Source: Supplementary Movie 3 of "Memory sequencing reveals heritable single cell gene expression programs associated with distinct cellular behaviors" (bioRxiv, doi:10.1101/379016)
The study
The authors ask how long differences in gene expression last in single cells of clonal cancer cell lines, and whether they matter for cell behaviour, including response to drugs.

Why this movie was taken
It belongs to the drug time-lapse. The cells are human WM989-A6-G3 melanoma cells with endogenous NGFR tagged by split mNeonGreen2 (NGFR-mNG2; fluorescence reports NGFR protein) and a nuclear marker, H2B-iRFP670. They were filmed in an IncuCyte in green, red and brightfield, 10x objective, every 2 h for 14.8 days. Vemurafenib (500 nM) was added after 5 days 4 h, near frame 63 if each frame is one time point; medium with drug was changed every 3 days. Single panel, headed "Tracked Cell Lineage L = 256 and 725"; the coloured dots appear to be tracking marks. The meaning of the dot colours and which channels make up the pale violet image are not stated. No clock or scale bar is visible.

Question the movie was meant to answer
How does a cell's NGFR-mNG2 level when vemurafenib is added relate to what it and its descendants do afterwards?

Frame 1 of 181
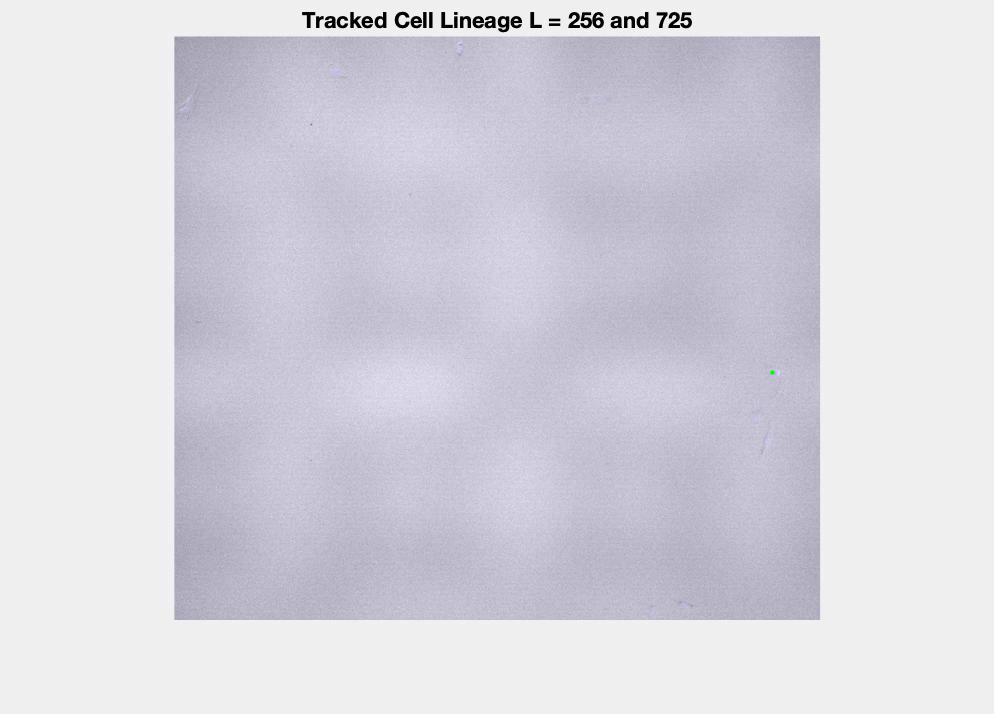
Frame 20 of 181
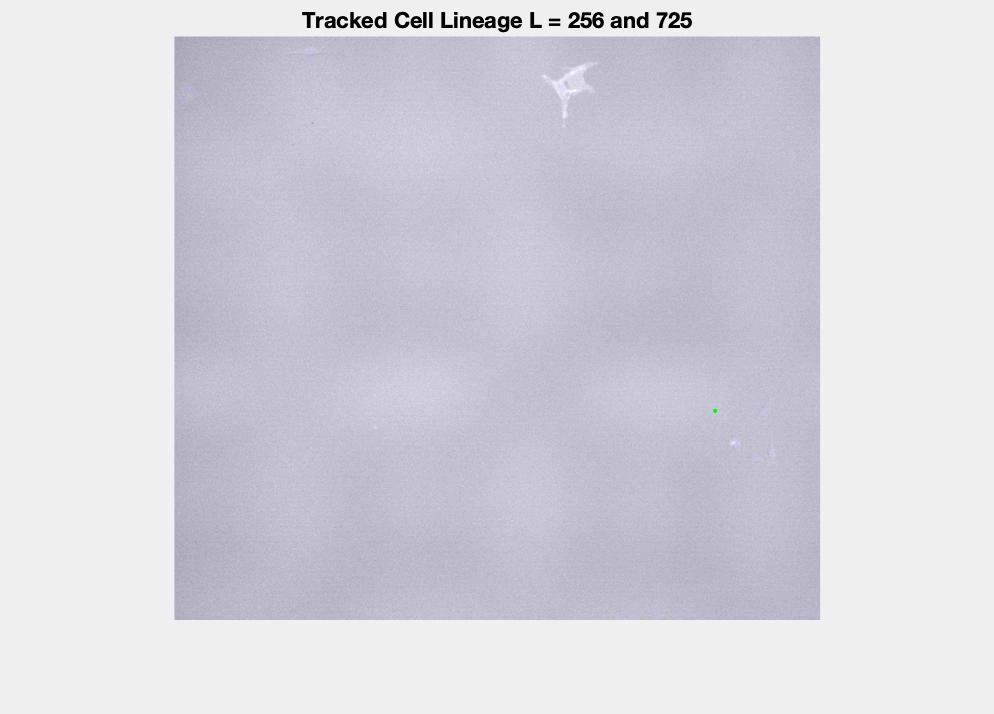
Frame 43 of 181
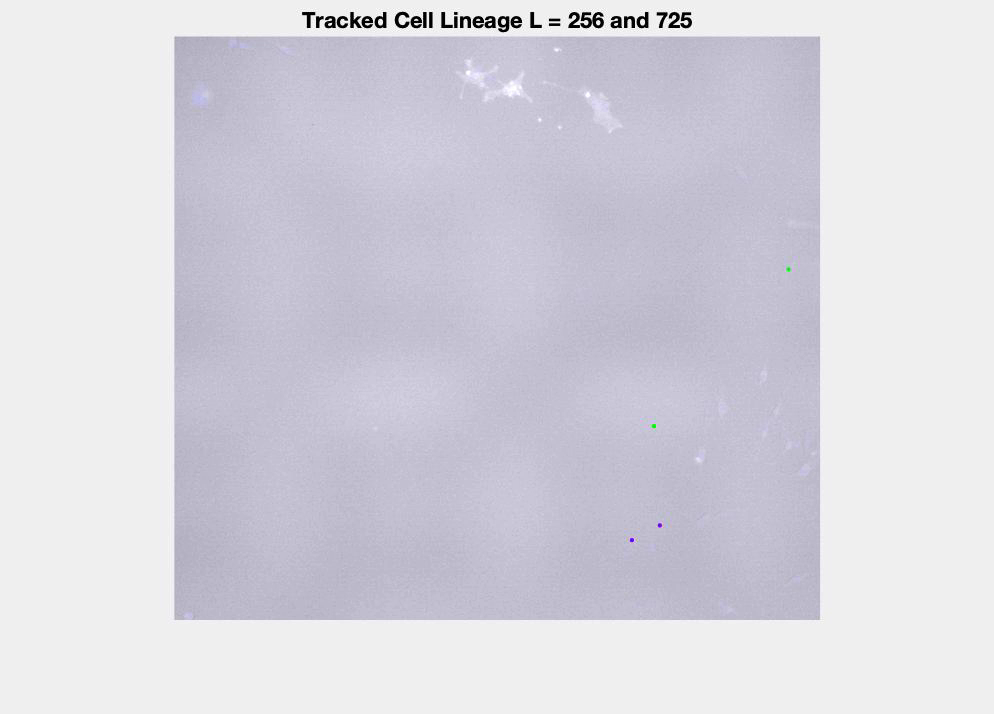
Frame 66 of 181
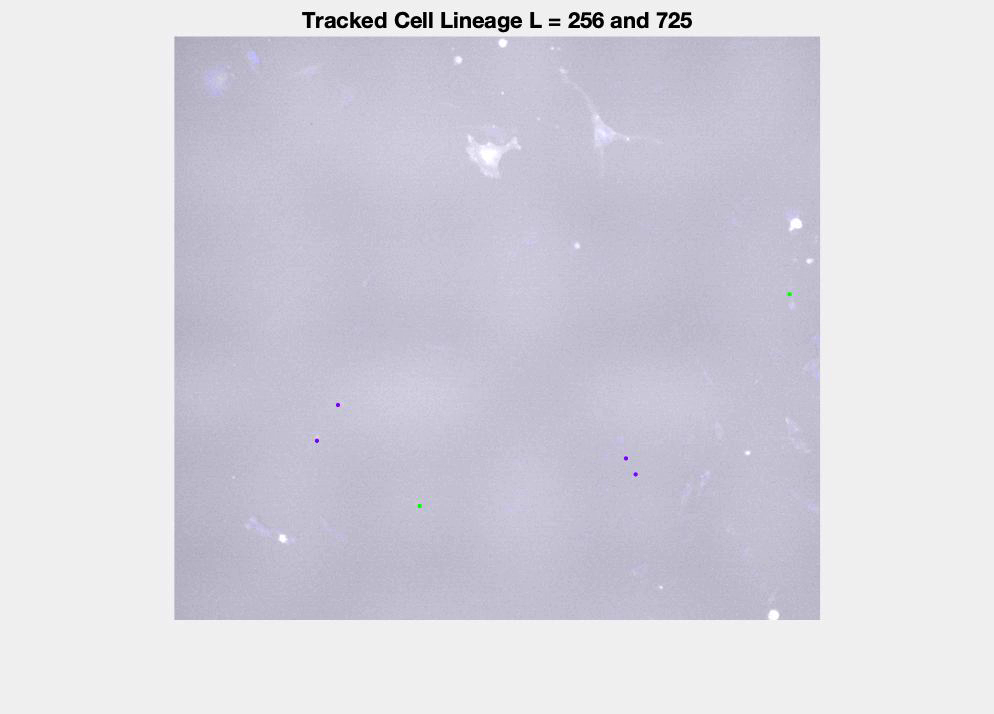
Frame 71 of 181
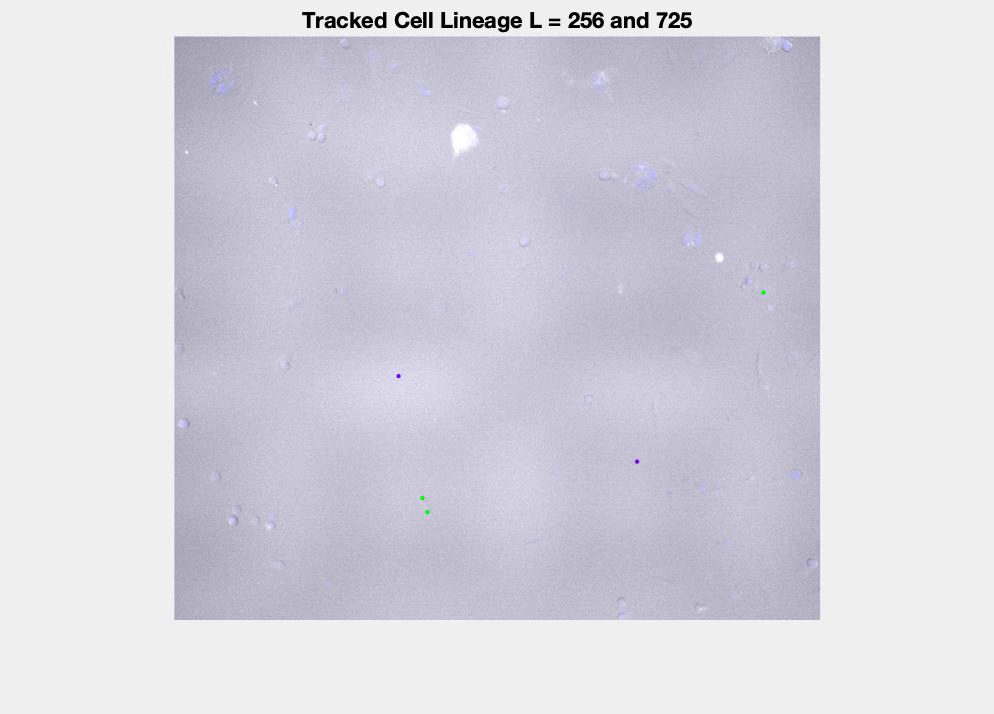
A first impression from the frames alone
Probable sisters enter the NGFR-high state together without drug. Seen: two faint adjacent cells, apparently from one division by frame 4, gain a branched bright signal visible by frame 10 and much stronger by frame 20 while staying spread. Other cells stay dim. Inference: a near-synchronous rise after birth suggests a predisposition set in the mother and inherited, with NGFR protein appearing only a generation later. Contact signalling between the sisters, or a shared local environment, would also synchronise them.

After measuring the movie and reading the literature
Sister melanoma cells switch on NGFR together
In one filmed case, both daughters of a dim melanoma cell began to make the resistance marker NGFR within hours of each other, before any drug, and soon differed in level; the same paper already plots families that rise this way, and the cause cannot be told from the film.

The tests that would show why the sisters match, separated sisters against touching strangers and mothers filmed for a whole cycle, cannot be run on these movies. What follows is one pair.

The pair is real and shares a mother. One compact dark cell with one nucleus becomes two at frame 4. Mother and newborns are at background in green, although a rounded daughter later reads +60.8 on the same measure, so a bright mother would have been seen. As the daughters flatten, signal becomes visible near frames 7-8, covers 580 pixels at frame 10 and twice that at frame 16, while empty regions stay near zero. Two nuclei lie in two lit lobes, 8.7 and 7.8 at frame 10: both cells carry it. Drug came days later.

Several results narrow the first reading. The lobes are unequal at frames 11 and 13, and individual onset times could not be measured. Once apart, the left cell is about twice as bright as the right (frames 32-37) and rounds up ten frames sooner. And signal appears 6-12 h after birth, in the daughters' own first cycle, not a generation later.

Inheritance is the likeliest cause, at about even odds. The paper finds sisters alike (r=0.58) and random pairs not (0.04), and other births in this field stay dim by eye. But Movie 2 speaks against counting from birth: all four tracked daughters of two founders are lit by frame 14, and the family that divided first is not the first to brighten. One of its sister pairs also splits twofold. In Movie 1 both tracked daughters rise in the same frame, unequally, about a day after birth. Shared surroundings, or recovery after plating in cells already high, would give much of this. Relatives are also neighbours here, and births fall near the start of filming, so the movies cannot choose.

The pattern is already in the paper. Fig. 2A-B shows two dim branches of one parent rising without drug and diverging. Supp. Fig. 5 plots two lineages whose branches climb together over days 1-2, matching Movie 2 by division times (my inference). Supp. Fig. 2 adds that fluorescence follows NGFR RNA only loosely (r=0.43), so protein onset is a poor clock for the decision. This pair itself is untracked and unplotted. Reasoning from matched siblings to an earlier maternal decision is established in blood cells (PMC6043612); sister synchrony then divergence, with the same caveat about surroundings, in ES cells (PMC6418128).

So: a sound observation of one pair, an ordinary example of the memory the paper reports, with cause untested.

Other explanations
(a) Contact or shared local environment (about 25%). For: the pair touch; in Movie 2 the daughters of three clustered founders rise within a few frames. Against: adjacent dim cells in the right cluster stay dim, which shows only that contact is not sufficient. The Movie 2 founders may be relatives.
(b) Recovery after plating in cells already NGFR-high (about 17%). For: both IncuCyte movies start dim and rise in the first 20-45 h, at a time not tied to birth in Movie 2; Supp. Fig. 5 rises over days 0-2. Against: most cells in the field do not rise; 10% times differ (frames 10 and 16). No direct evidence of protein loss found, and plating time not found. Untested.
(c) Illumination, focus or gain (under 3%): empty regions fall to near 0 while the pair rises.
(d) One bright cell over a dim one (under 5%): two lit lobes with two nuclear patches, two bright cells after separation.
(e) Brightness from cell shape (under 3%): rounding raises brightness (frame 48, +60.8), yet the rounded newborns were at background and the signal rose while they spread.

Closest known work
Nearest: source preprint 10.1101/379016 (opened): same line and reporter, sister correlation, branches rising together and diverging. Left as new: only this one unreported pair and the explicit remark on onset timing.
PMC6043612 (passages opened): correlated marker onsets in blood-cell genealogies used to infer a decision generations earlier; same logic, other cells, many genealogies.
PMC6418128 (passages opened): mouse ES sisters correlated and often synchronous, then diverging; some synchrony in nearby non-sisters; warns that inheritance and microenvironment can be indistinguishable.
PMC10628298 (passages opened): barcoded WM989 lineages, memory and switching; no live onset timing in the passages read.
PMC8835814 (search opening only): NGFR transcriptional reporter in melanoma.

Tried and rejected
Not possible: separated sisters against touching non-relatives; time since birth against time since plating (IncuCyte births measured fall in frames 4-9). First crop missed the pair. Watershed splitting is unreliable at frames 28-31; small patches are used at frames 10-16 and separated cells from 32; patch identity is not followed between frames. The nuclear colour map has coarse compression blocks. Dot detection in Movie 2 picks up compression specks, and frames 5-10 have a background spread as large as the signal, so first onset there is unresolved. Movie 1 rings may include light from bright neighbours. My earlier by-eye remark that Movie 1's tracked cells brighten as one group is withdrawn: they brighten gradually and unequally. Search for NGFR loss on trypsin found nothing direct.

